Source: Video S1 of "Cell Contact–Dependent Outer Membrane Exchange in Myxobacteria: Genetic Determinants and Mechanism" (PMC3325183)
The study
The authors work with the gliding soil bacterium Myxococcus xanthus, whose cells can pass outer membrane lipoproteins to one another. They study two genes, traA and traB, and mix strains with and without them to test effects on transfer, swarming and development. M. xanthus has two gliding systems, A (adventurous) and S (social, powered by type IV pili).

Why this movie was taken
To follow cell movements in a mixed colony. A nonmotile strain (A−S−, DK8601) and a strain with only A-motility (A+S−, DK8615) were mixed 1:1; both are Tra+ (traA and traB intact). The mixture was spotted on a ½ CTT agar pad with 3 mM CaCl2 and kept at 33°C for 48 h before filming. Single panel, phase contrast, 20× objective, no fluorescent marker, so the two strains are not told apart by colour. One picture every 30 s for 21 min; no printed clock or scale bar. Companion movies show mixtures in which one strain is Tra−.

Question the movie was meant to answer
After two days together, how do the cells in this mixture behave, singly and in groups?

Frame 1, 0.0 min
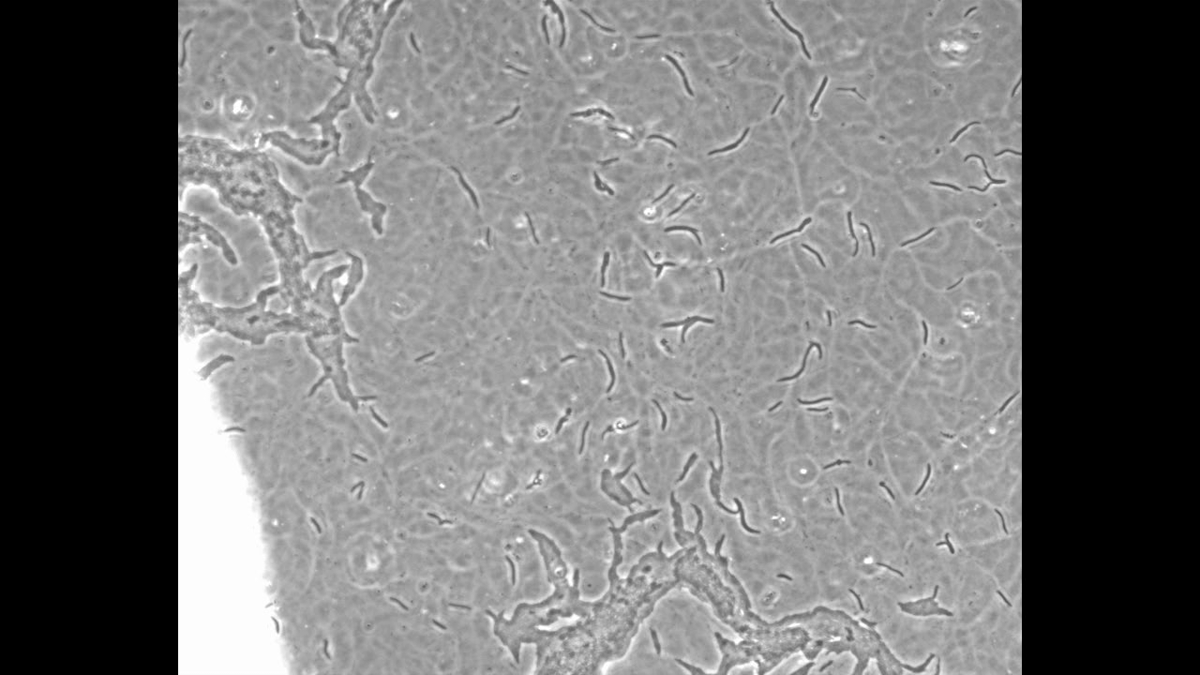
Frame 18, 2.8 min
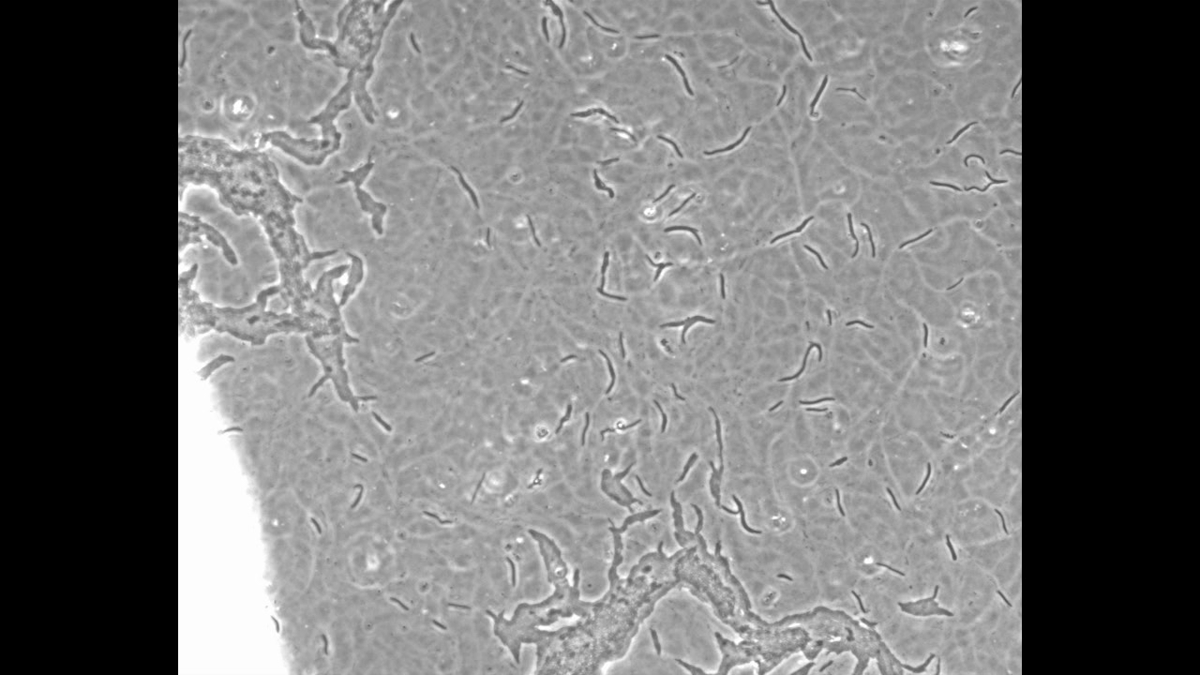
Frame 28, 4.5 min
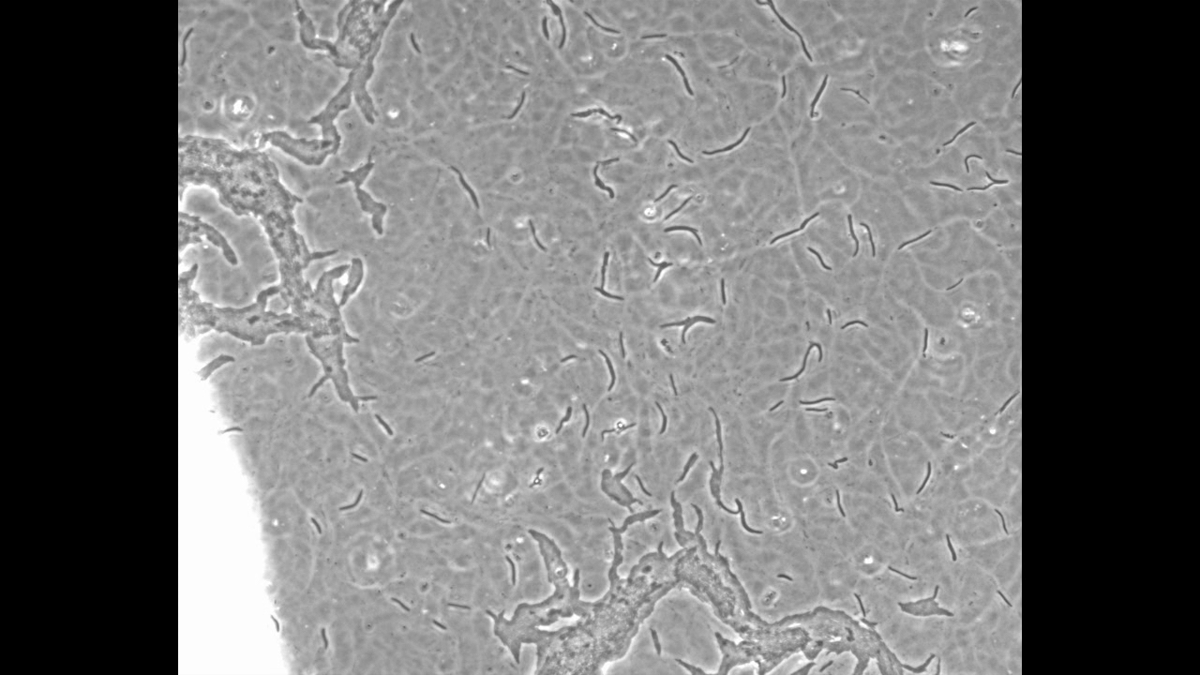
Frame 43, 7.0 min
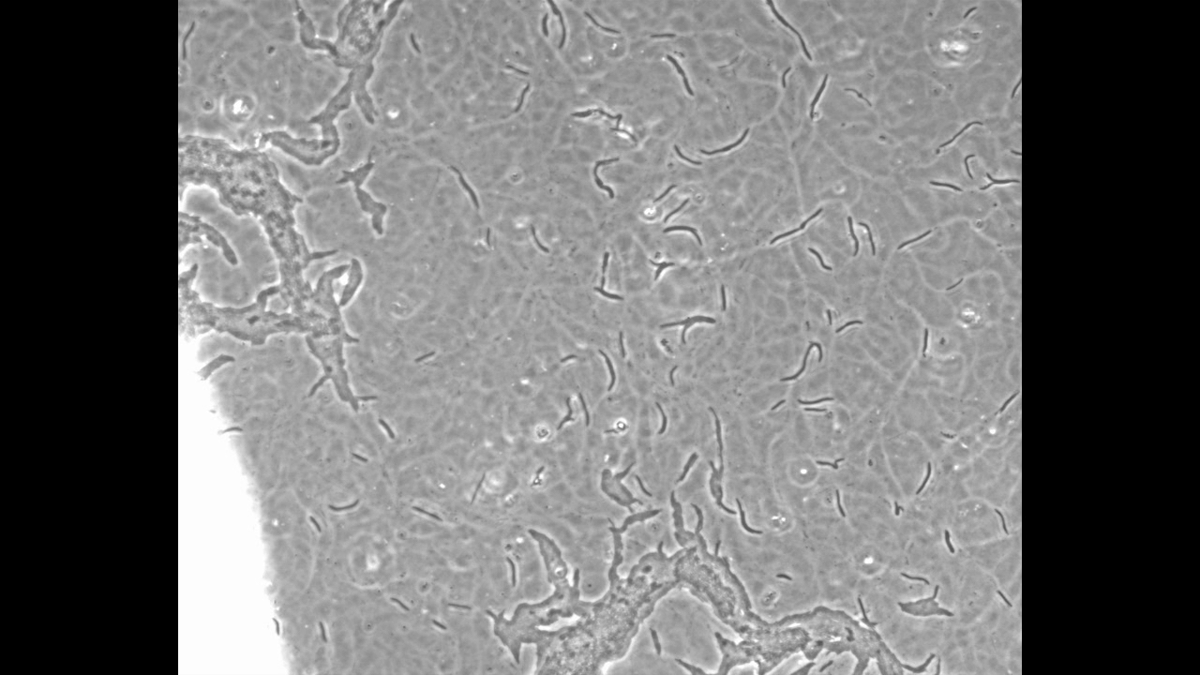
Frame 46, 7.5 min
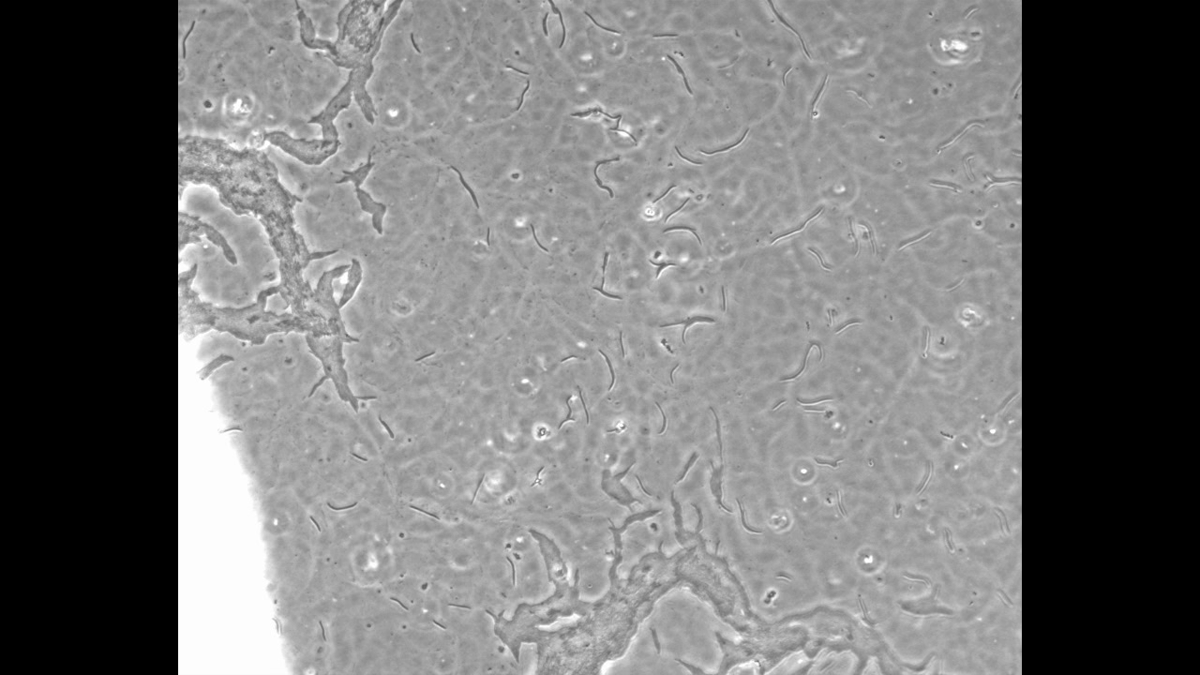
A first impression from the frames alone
Motility in a Tra+ mixture is weakened but not abolished, and current gliding looks too small for the trail network. Seen: over 21 min the raft bodies keep their outlines and many isolated rods stay put, while other rods creep slowly in independent directions. The agar is crossed by a far denser network of fine tracks than current movement would produce. Earlier notes counted about half of 27 isolated rods and groups moving, and a much larger share of objects holding position here than in the companion movies, which are not shown here. Inference: A-motile cells may have slowed during 48 h of Tra-dependent contact. A simpler reading must be excluded: in a 1:1 mixture the still half could be just the nonmotile strain. The two readings differ in speed. Pure mixing predicts normal speed in the motile half, whereas the movers here also look slow. Density, medium and age could slow them too.

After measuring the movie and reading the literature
Stalled mixed bacterial colony with unusually long rods
In one film of two soil-bacterium strains that can swap outer membranes, cell groups are frozen after two days and more lone rods sit still than in two control films, but those that glide are not measurably slower; the paper already reports the stall, though not that lone rods in this film are longer.

Tests that would settle the cause (labelled strains, viability dye, toxin-negative partner, a pure A+S- film, several fields) cannot be run on these files. What follows is one Tra+ film against two Tra- films.

Myxococcus xanthus cells in contact can swap outer membrane through TraA and TraB. After two days in a mixture of a nonmotile and an A-motile Tra+ strain, groups are frozen: 2 of 2 raft regions hardly change over 10 min (correlation 0.98-0.99), while 4 of 4 group regions in the controls do (0.28-0.52). Duplicate frames were removed and drift checked.

Lone rods also move less often on most measures. Over 5 min, 47 of 155 matched tracks shift in S1, against 22 of 39 and 21 of 30; for equal-length rods over 10 min from the 5-min mark, 5 of 34 leave their place, against 17 of 29 and 18 of 27. Against this, 2.5-min tracks give 47 of 206 in S1 and 42 of 172 in S2, no difference; only S3, 69 of 141, stands apart. The stall of groups is firm; the size of the single-cell effect is not.

The reader's 'slow movers' is not confirmed: 10.0 px per 5 min in S1, 6.2 and 8.9 in the controls, though fast control cells may be lost by tracking. Nor are trails paradoxical: they are denser than near the control fronts, but at the present 707 px per 21 min the measured network needs about 2-5 h.

Rods are longer in S1: 55 of 104 exceed 24 px, against 23 of 163 and 41 of 161, at similar width. Whether long rods are the still or the moving ones is contradictory, and pairs or magnification are not fully excluded. One rod faded in place, but my counters could not turn this into a rate.

The source paper states the main result: a block of group movement by day 2 and occasional aberrant single-cell movement in Video S1, with robust movement in S2 and S3. Figures 7 and 8 show the matching swarm and spore blocks. Later work attributes swarm inhibition to SitA toxins passed by TraA-dependent exchange, causing filamentation and lysis (lineage). Applying this to these strains is inference, since the prophage state of DK8601 was not found.

Verdict: already in the source paper, and very probably explained since. The long rods and normal mover speed are small, single-film additions.

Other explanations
(1) Plain 1:1 mixing as the whole account, about 15%. For: movers are not slow; still rods surely include nonmotile cells; 2.5-min moving counts S1 47/206 = S2 42/172. Against: the controls are also 1:1 mixtures, yet their groups move in 4 of 4 regions and more rods move over 5 min (22/39, 21/30 against 47/155). (2) Uniform slowing of motile cells, as the reader inferred, about 5%: movers 10.0 px per 5 min against 6.2 and 8.9; not excluded, because fast cells are lost in crowded controls. (3) Field, density or age, about 15%: S1 is sparse, already crossed agar, the controls an advancing front; untestable with one field each, though the colony-scale block is Tra-dependent (Fig 7). (4) Drift, duplicates and splicing: controlled; defocus affects some pictures. (5) For long rods: end-to-end pairs, bundles or a different magnification. Thin-only filtering keeps the difference, one separated pair shows units of about 30 px by eye, and width is similar (4.5, 4.5, 4.75 px); none is a full exclusion.

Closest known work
Nearest for the finding: PMC3325183 (source, opened): same movie, same stall, described without counts. Nearest for the cause: PMC5562445 (Vassallo 2017, opened): SitA1 is the main swarm-inhibition toxin, TraA-dependent, kills motile DK1622; SitA1/2 targets filament and lyse after 24 h. Same: Tra-dependent block of motile cells by a nonmotile partner, and long cells. Differs: mostly DK1622-type targets and engineered toxin donors, not gliding of single cells at 48 h. PMC6880969 (opened): DK101 carries three Mx-alpha repeats, DK1622 lost two; traA mutants escape inhibition. Dey et al. 2016 (cell death) is cited there but was not found by search or opened. Left as new: counts for this movie, mover speed not reduced, and longer rods in the one Tra+ film.

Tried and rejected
Length against motion is contradictory: movers are longer in tracks (31 vs 20 px) but overlap shows no trend (rho -0.15 to 0.11), and rods >=32 px moved off less (23%, 19%, 15%) than 24-32 px rods (62%, 40%, 33%). Overlap itself favours long rods, hence the length-matched counts. Lysis: one rod of S1 lost half its contrast between 12.5 and 13.0 min, but the first counter missed it, and the second gave 3 hits of 167 in S1 and dozens in S2 and S3, where passing rods trigger it; fading is one anecdote, not a rate. Movers following old trails: 51% of 177 sites above control, p=0.50, not supported. First trail measure had too little free area, redone in a check. The 1 Tra+ film cannot separate strain effect from field.

